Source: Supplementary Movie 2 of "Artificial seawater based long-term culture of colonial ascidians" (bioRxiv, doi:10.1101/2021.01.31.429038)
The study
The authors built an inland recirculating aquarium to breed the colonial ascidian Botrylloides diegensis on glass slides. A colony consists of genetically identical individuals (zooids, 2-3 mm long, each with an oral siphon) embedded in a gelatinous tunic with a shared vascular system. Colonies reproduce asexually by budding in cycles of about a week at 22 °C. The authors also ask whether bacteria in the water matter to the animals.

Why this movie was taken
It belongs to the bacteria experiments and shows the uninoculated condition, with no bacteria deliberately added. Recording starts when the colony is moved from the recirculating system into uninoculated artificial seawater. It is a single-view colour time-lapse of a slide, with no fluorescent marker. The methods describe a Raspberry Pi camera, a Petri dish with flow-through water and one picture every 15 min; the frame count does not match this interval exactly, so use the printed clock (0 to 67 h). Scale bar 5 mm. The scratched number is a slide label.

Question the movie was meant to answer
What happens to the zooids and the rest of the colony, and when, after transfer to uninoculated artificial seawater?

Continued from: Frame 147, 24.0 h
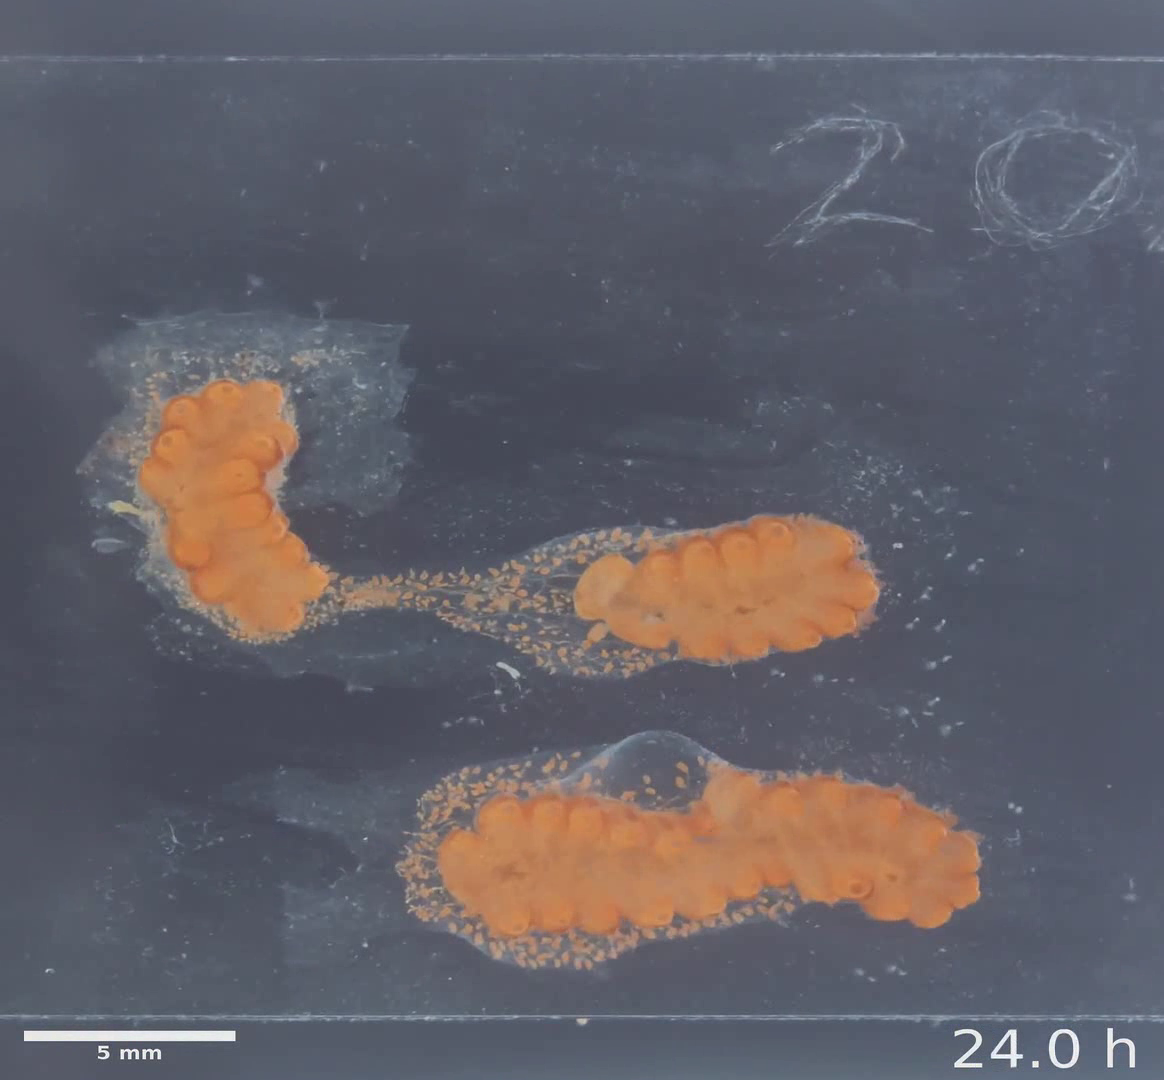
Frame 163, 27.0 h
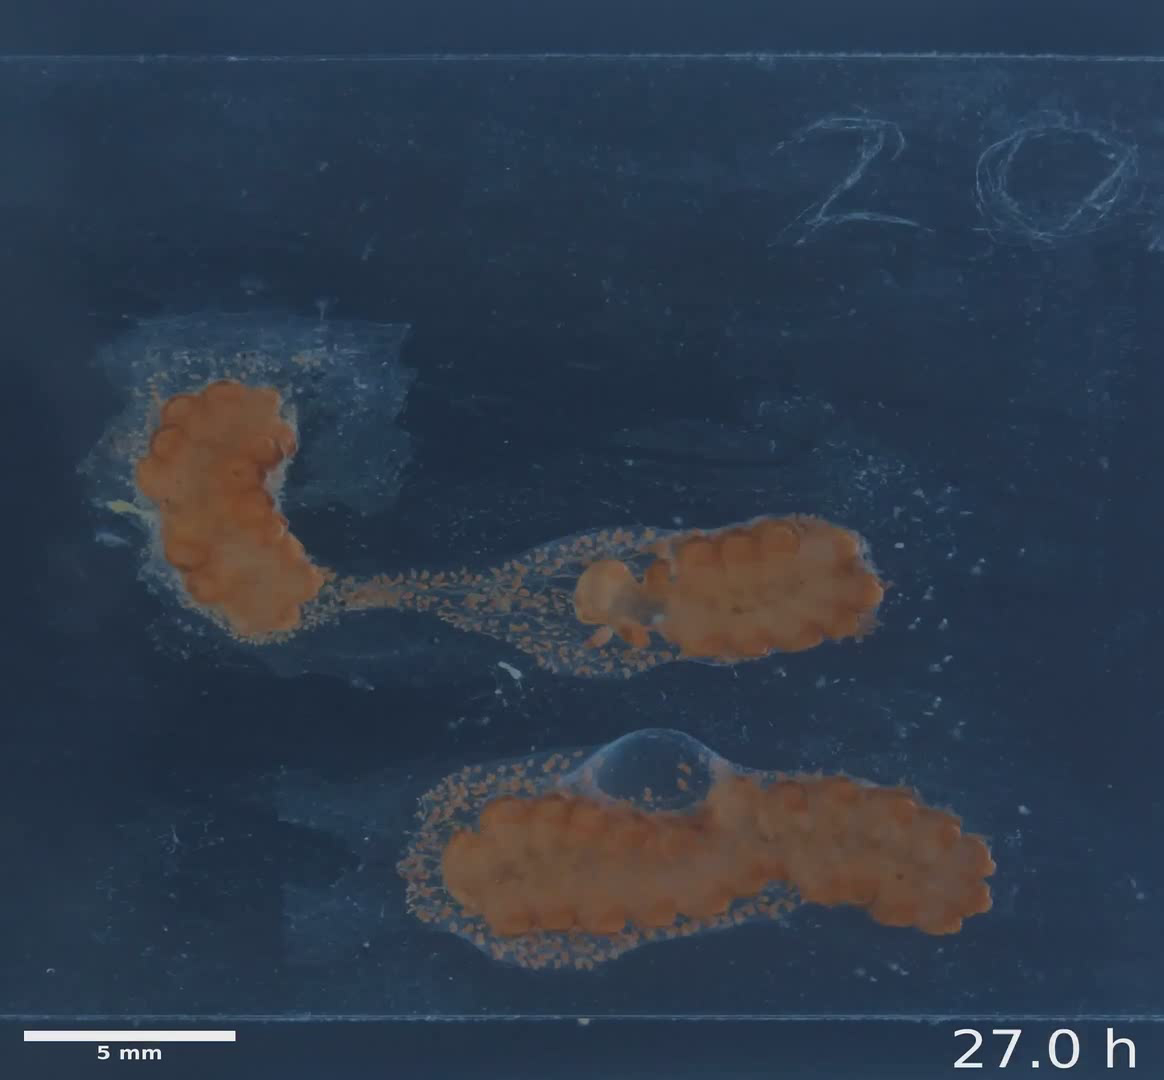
The middle group's organisation starts to break down at its bridge end: the zooids next to the bridge withdraw or shrink, while one pale, rounded body stays in place. The gap opens step by step from about 25 h and reaches roughly 1 mm by 27 h. The opposite end edges outward by only about 0.1 mm, so sliding of the whole group cannot explain it. Small, dense bodies appear in the gap; they could be shrinking zooids, buds uncovered by the withdrawal, or both. Local zooid resorption has become plausible, and this one-way change fits my earlier explanation of reversible muscle tone less well, although colony-wide takeover is not evident.

The ampullae keep filling and become more deeply pigmented, covering nearly a quarter of the vessel bridge by 26 h, which strengthens the case that the colony is preparing for takeover.

The lower group's far end extends by about 0.3 mm, while its zooids draw down from the clear tunic dome, which now looks rounder and fuller. The vascular bridge persists. The lower group's persistent siphon stays ringed until 26.5 h; its disappearance at 27 h coincides with dimming, so closure is uncertain.

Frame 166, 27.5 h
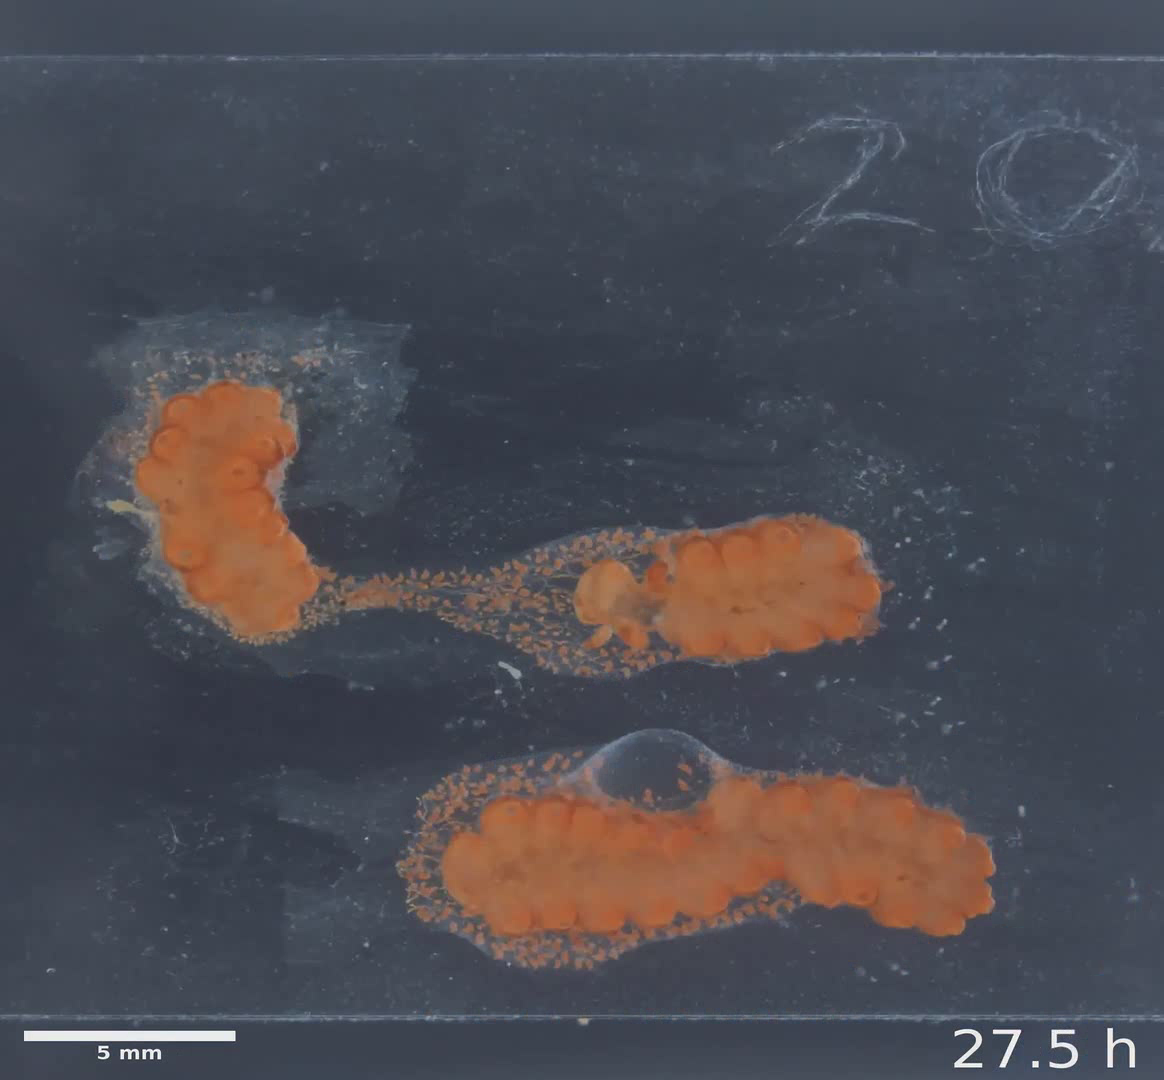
The colony holds its form over this half hour, and the withdrawal at the middle group's bridge end pauses. The gap stays about 1 mm wide and the pale, rounded body and small dense bodies keep their places, so this breakdown seems to advance in steps rather than continuously. The pale body remains paler than its neighbours under both lighting conditions, so the difference is probably real. It may be a zooid losing blood or tissue, but nothing here separates resorption from contraction.

The lower group's persistent siphon shows its ring again once the light brightens, as does one in the curved group. The apparent loss at 27 h was therefore probably poor visibility, although a brief closure, or a reaction to the light change, cannot be excluded. Most other siphons still look like closed domes, so feeding flow is probably limited.

The ampullae, vascular bridge and clear tunic dome are unchanged, and the brighter body colour is no sign of recovery.

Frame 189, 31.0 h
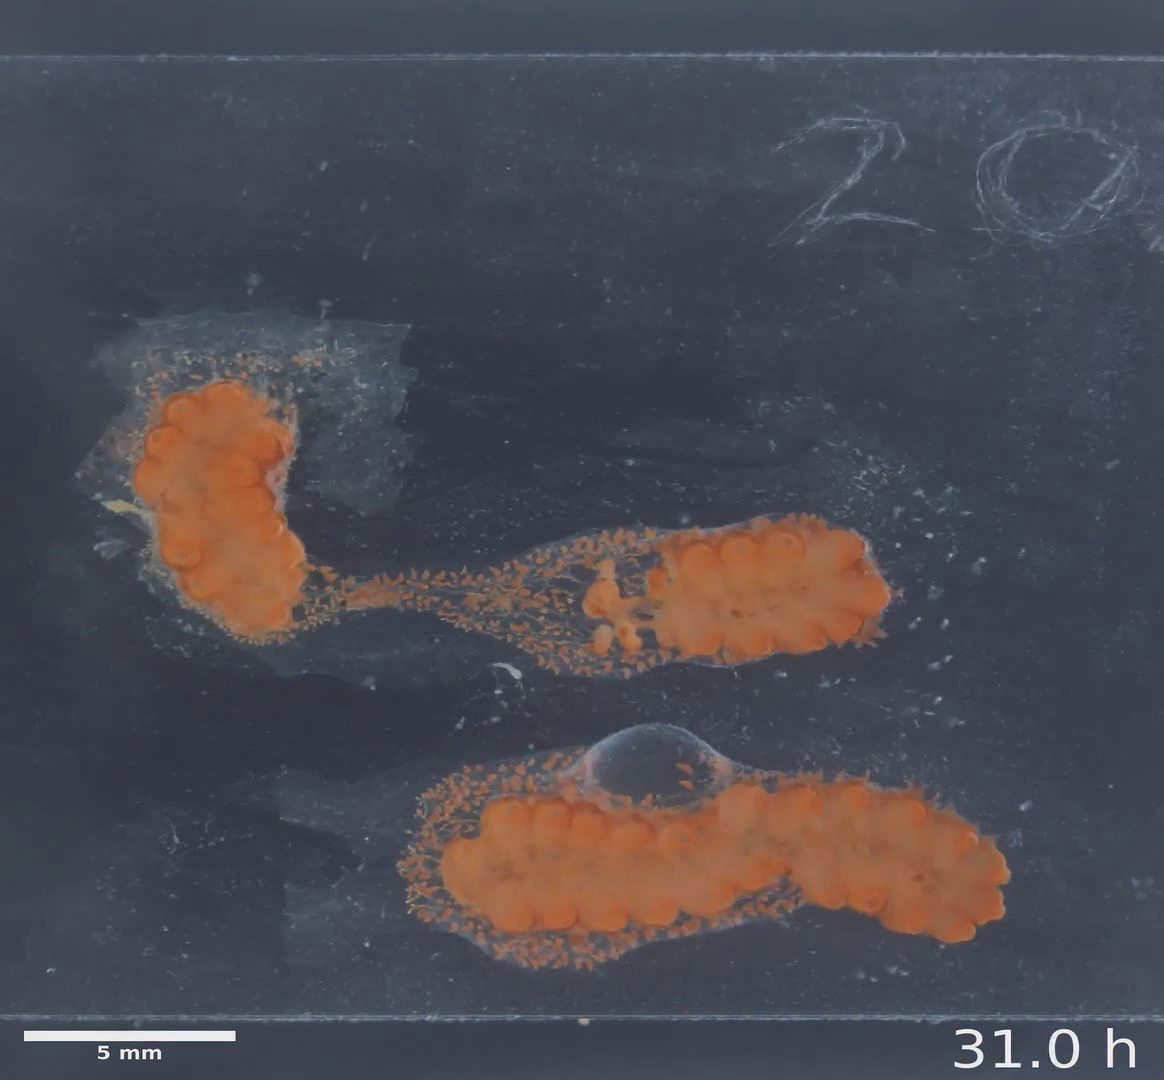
The pale body at the middle group's bridge end now collapses, making local zooid resorption more likely than simple muscle contraction. It holds its shape until about 29 h, then shrinks sharply by 30-30.5 h, leaving small lobes beside vessel strands as the hazy tissue between it and the group clears. In botryllid takeover, dying zooids contract while phagocytes clear their cells. Something similar is probable here, although loss of fluid could explain much of the speed, and the lobes could be remnants or uncovered buds.

The curved group draws back about 0.3 mm at its bridge end and uncovers ampullae at its upper inner corner. Meanwhile, the lower group's far end advances by a similar distance and the middle group's by about 0.2 mm, where fine ampullae now project. Spreading and regression therefore run together, perhaps as blood shifts toward the advancing ends. Most zooids remain full, so this is not yet colony-wide takeover.

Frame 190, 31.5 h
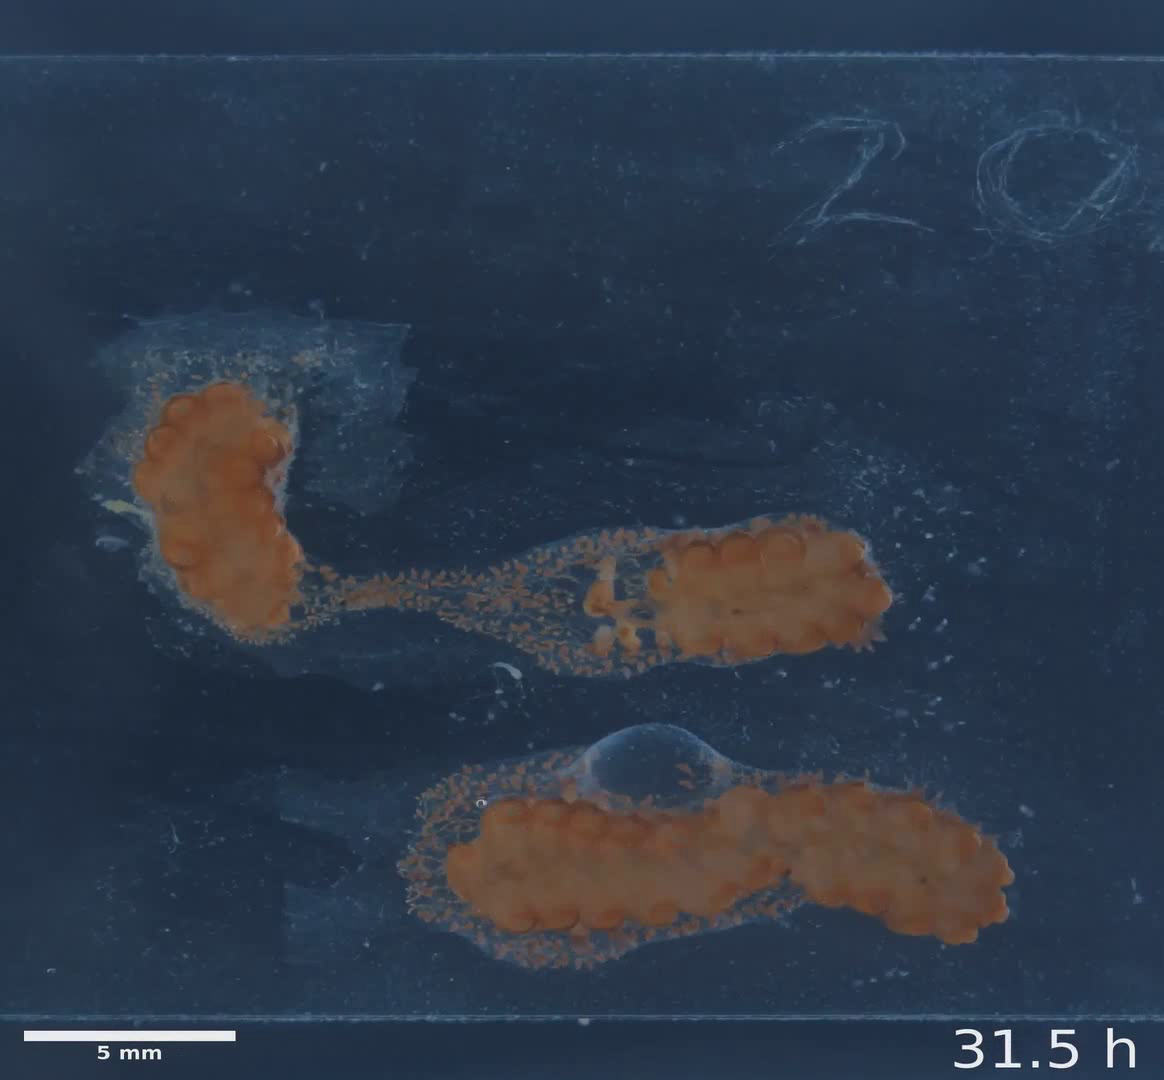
The shrinking zooid at the middle group's bridge end continues to contract. Its remnant narrows to a small dense body joined to the group by strands of tissue or vessel. As it draws away, the pale lobe above it is exposed along more of its length and looks like a separate oval body, which would suit a bud being uncovered by a dying parent better than a fragment of that parent. The light dims at the same time and trims faint edges, so half an hour is modest evidence. No neighbouring zooid visibly joins the collapse.

The lower group's slow shift continues at most weakly: its ampulla-rich end draws in and its far end edges out by no more than about 0.1 mm each, close to what the dimming alone can mimic. The curved group's bridge end recedes by a similar amount. The direction matches the earlier trend, but this step alone does not show that body mass or blood is being redistributed.

The ampullae, vascular bridge and clear tunic dome persist. Siphon state and the duller body colour cannot be interpreted in this light.

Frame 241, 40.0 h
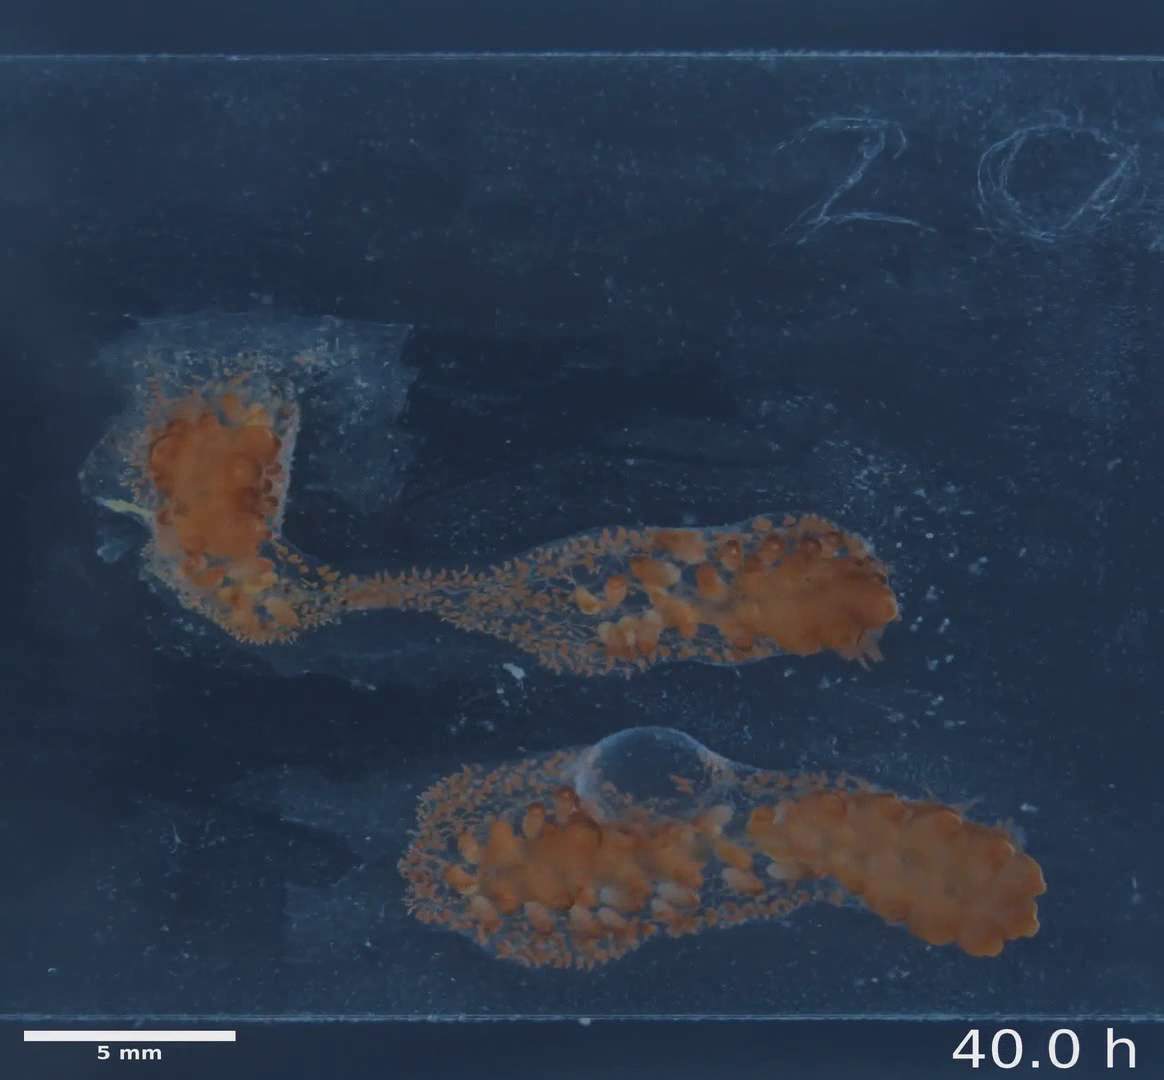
The adult zooids now contract toward the centre of each group over much of the colony, and pale oval bodies about 0.7 mm long come into view around them. This fits takeover: in botryllids, old zooids regress inward as the buds beside them become the next generation. The bodies are probably such buds, though shrunken zooids can't be excluded until siphons open.

The wider break-up begins after about 34 h. The curved group opens at its bridge end by 35.5 h, the lower group's middle and lower edge by 37 h, and the middle group widely by 38.5-40 h. In the middle group's first gap, two kinds of body have separated. Smooth ovals persist and become plumper, as buds would, whereas the collapsed zooid has become a small dense remnant on a thin stalk and a second lobed body beside it also stays small, as resorbing adults would.

The lower group's far half stays compact, separates at the waist and advances about 0.75 mm, so regression is not synchronous. Whether transfer triggered or merely coincided with it remains open. Ampullae and the bridge stay densely filled, so the shared circulation could still support the buds.

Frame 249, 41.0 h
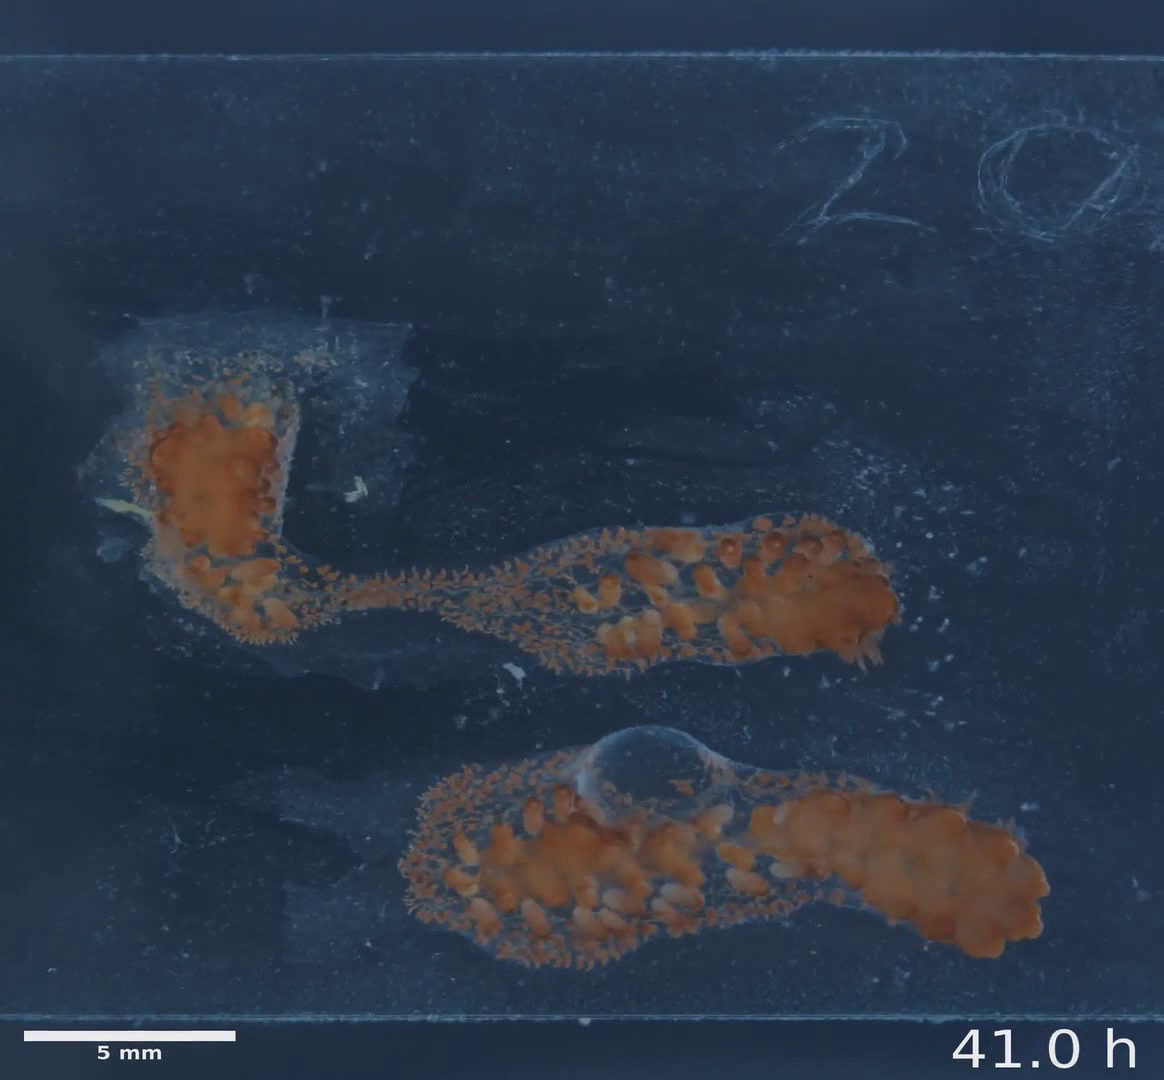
The adult zooids keep contracting toward the group centres, so the takeover-like regression continues in steady light rather than pausing. In the curved group, the central mass pulls away from the pale bodies at the bridge end, opening a gap of roughly 0.2-0.3 mm. In the middle group, oval bodies that were partly joined to the retreating mass now stand apart in the vessel network, and the lower group's near half shows more of its bodies as distinct ovals.

The ovals largely hold their size and place while the adult tissue between them draws back, which supports buds uncovered by regressing parents over zooids that are themselves shrinking. None has a clear open siphon, so there is no evidence yet of a feeding new generation.

The lower group's far half still has full, tightly packed zooids, and any outward shift is only about 0.1 mm. Regression thus remains regional. The ampullae and bridge stay filled, so blood could still carry material from dying zooids to buds, though flow is not visible.

